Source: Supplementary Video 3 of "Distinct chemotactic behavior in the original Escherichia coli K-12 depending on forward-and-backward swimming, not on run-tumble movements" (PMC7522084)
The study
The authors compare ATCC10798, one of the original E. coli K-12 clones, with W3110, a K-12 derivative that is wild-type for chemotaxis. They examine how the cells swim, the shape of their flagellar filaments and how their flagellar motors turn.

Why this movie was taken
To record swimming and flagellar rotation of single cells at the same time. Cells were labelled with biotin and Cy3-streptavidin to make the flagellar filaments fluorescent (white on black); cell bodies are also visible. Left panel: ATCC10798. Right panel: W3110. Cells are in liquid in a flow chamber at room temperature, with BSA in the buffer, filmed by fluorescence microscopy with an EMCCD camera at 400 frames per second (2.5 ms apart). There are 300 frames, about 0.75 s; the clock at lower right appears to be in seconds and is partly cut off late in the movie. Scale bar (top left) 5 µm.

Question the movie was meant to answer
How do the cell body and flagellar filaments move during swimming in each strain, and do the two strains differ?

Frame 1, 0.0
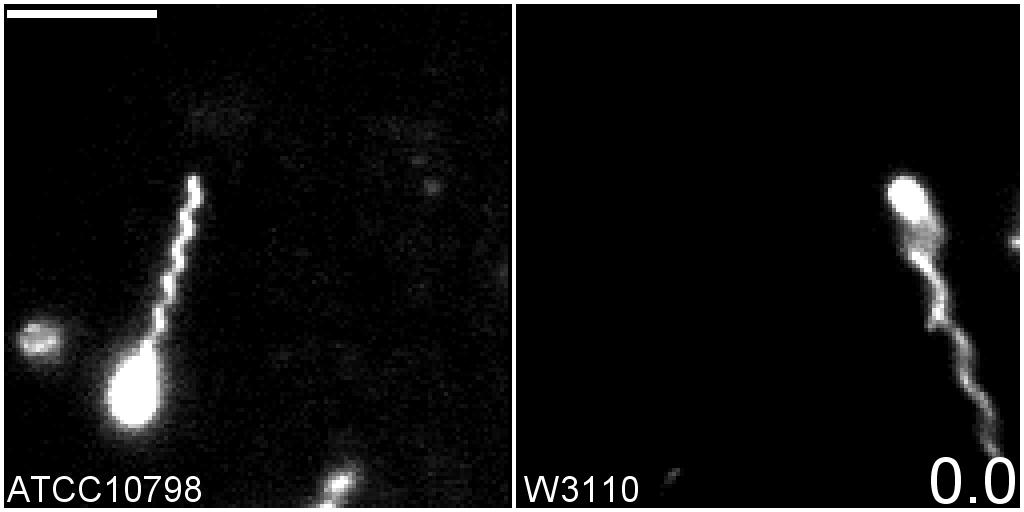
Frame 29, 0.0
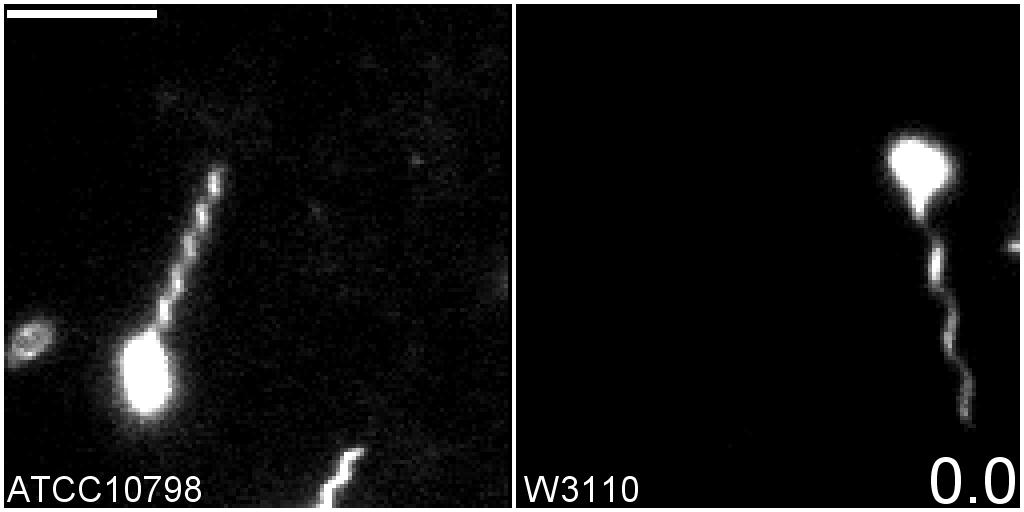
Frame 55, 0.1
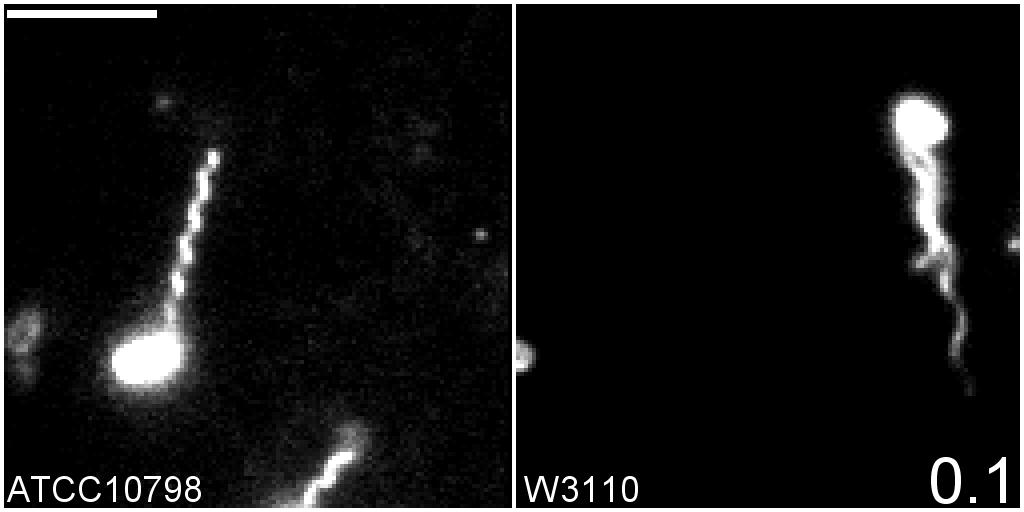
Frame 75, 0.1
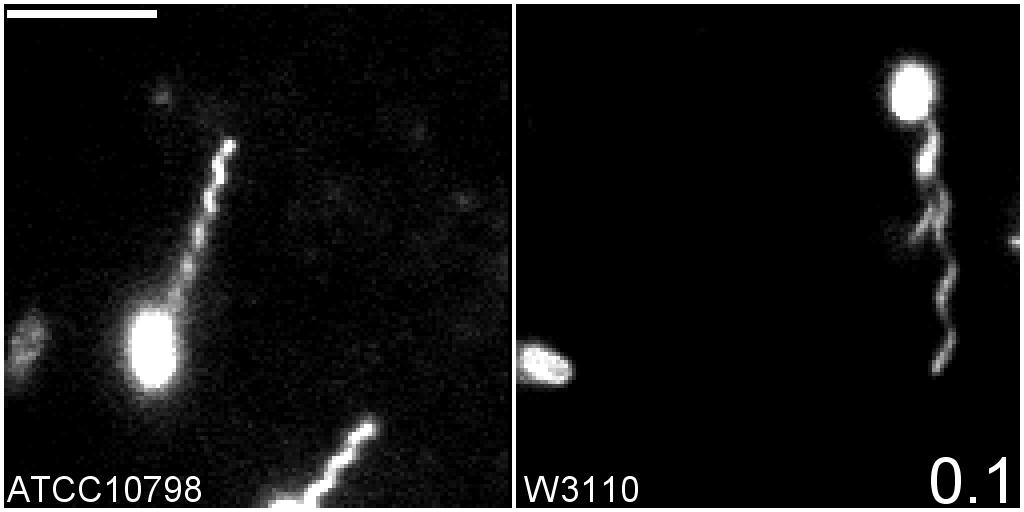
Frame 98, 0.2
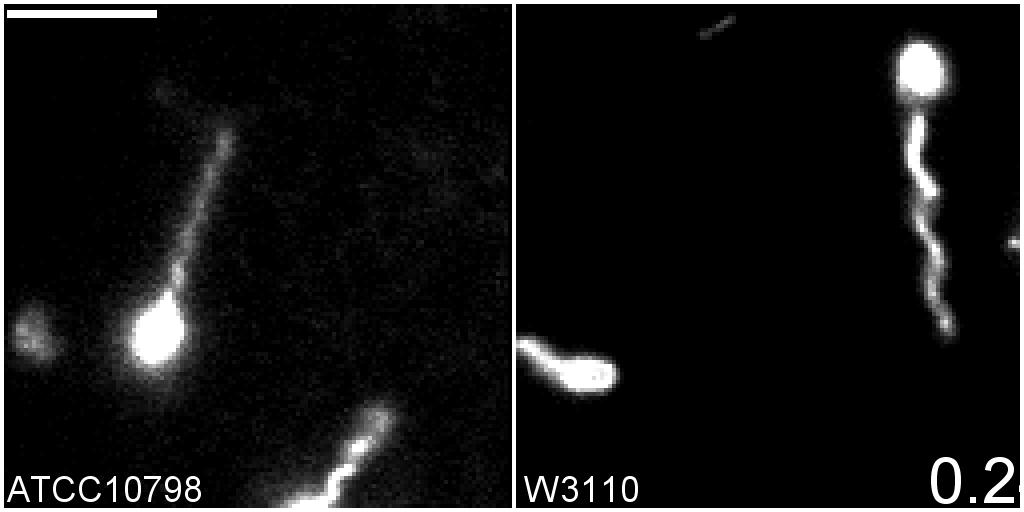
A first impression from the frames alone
A single curly-like filament pulls the ATCC10798 cell, with no visible reversal. Seen: the filament tip leads and the body follows for the whole record. The roughly 1.1 µm coils run from free tip toward the body (from the denser notes), and a neighbour with similar coils also advances tip-first. Known: a left-handed normal filament turning counterclockwise pushes, and the curly form is usually described as a right-handed form adopted during clockwise rotation. Inference: if this filament is right-handed, its motor turns counterclockwise and the strain has a form that is curly by default, making counterclockwise the pulling direction. That would invert the usual run geometry without any motor reversal. The alternative, a left-handed helix turning clockwise, is not excluded here. This may be the paper's own central result.

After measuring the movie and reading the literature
Curly filament pulls cell without motor reversal
In the original E. coli K-12 strain the tail is permanently coiled the opposite way round, so the motor's ordinary counterclockwise spin drags the cell along tail-first; the source paper reports and explains this itself.

E. coli normally swims body-first: left-handed filaments turn counterclockwise and push. The first reader saw an ATCC10798 cell led by a short-pitched filament and proposed that the filament is right-handed by default, so that counterclockwise rotation pulls.

First, what this movie cannot test: it shows neither handedness nor motor direction directly in the swimming cell. Those come from TIRF cells and geometry.

The observation holds in 2 of 2 ATCC10798 cells with a visible filament. The main cell moves 5.7 um in 0.75 s toward its tip, with no reversal across six windows. Its waves have a pitch of 1.06-1.11 um and run tip-to-body at 63-105 Hz in all six. The neighbour does the same in three windows, 1.10-1.13 um and 88-96 Hz, until it leaves focus. The same measurement reads synthetic waves correctly and reads the one W3110 cell measured as body-to-tip. Whether the filament is single is not resolved.

Handedness comes from TIRF, where only the glass-facing side of a helix lights up. In Video 4 one ATCC10798 cell keeps its slant and its 1.1 um pitch whether waves run toward or away from the body. Three of three W3110 filaments in Video 5 slant the other way (convention checked). Taking W3110's normal form as left-handed, ATCC10798's is right-handed, and tip-to-body waves then mean counterclockwise rotation. The swimming cells of the main movie show the same contrast of slant, which depends on focus and is only supporting.

Against the reading: three of four background specks drift the same way as the cells, at up to 4.9 um/s, and one drifts the opposite way. The speed may therefore be overstated, but drift cannot produce the waves. An attempt to count tip-first cells in Video 2 failed its control and is not used.

This is the paper's own central result. It states that backward movement is driven by counterclockwise rotation of right-handed filaments, plots the same kymograph in Fig. 2a, finds the same pitch in both directions, and traces the cause to FliC(N87K) by allele replacement and complementation. I did not test that cause. One point remains open: 96 backward against 14 forward swimmers, though tethered motors are 61% clockwise. Selection of cells is the simplest explanation, and this movie cannot decide. The finding is correct and already reported, so its interest as a discovery is low.

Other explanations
1. Left-handed helix turning clockwise: 0.03. It would give the same 2D waves. Against: opposite slant to W3110 in TIRF (1 ATCC10798 cell against 3 W3110 filaments) and in the main movie; 1.1 um curly pitch. Not directly excluded in the swimming cell.
2. Curly form induced by clockwise rotation, as in a tumble: below 0.02. A right-handed filament with waves toward the body is not turning clockwise; the Video 4 cell keeps its form in both directions.
3. Drift carrying the cells: below 0.02 as the whole cause. For it: three of four tracked specks move up at 1.0, 2.1 and 4.9 um/s, as the cells do, and both cells have similar speeds. Against: the fourth moves down and left (-2.1, -3.2 um/s), no speck is as fast as the cells, and drift cannot make tip-to-body waves. Specks may also diffuse or be stirred by the swimmer. 0.089 um per revolution is close to the paper's 0.083.
4. Aliasing: below 0.01. 63-105 Hz is under the 200 Hz limit and bands are continuous.

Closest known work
Nearest: PMC7522084, the source (opened). Same claim, same movie, with genetics and TIRF; nothing of the claim is left as new.
PMC7326100 (opened, passages around search words): E. coli swarmers back up; it cites Turner et al. 2010 for normal-to-curly change on CCW-to-CW switching and shows reversal in a cheY deletion without switching. Same: cells reversing along their axis. Differs: the filaments are not reported there as fixed in the curly form.
PMC7834020 (not opened, abstract opening only): H. pylori swims at different speeds in counterclockwise and clockwise rotation.
The source credits an earlier curly Salmonella mutant with reversals (its reference 24); I did not open that paper.

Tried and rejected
Scale in checks wrong (bar mis-measured); their um values and 0.68 um pitch are discarded. In a check the tip-to-body power ratio was only 1.7-7.2; a check, with a pitch band set from the corrected scale, replaces it with 10-60, same direction in all windows.
First W3110 slant script crashed after one bin; redone in a check.
A check's 45-degree sanity line read 135; a check with off-diagonal and thicker lines read correctly, so a special case of the exact diagonal is the likely reason.
Automatic tip-first/body-first count: no usable samples in Video 2, 1 to 3 in Video 9, which could not confirm the expected body-first control. Rejected.
Speck tracking did not show the absence of drift.
Seven-word-type literature searches found no other paper on a fixed curly filament pulling E. coli; the search covers titles and abstracts only.

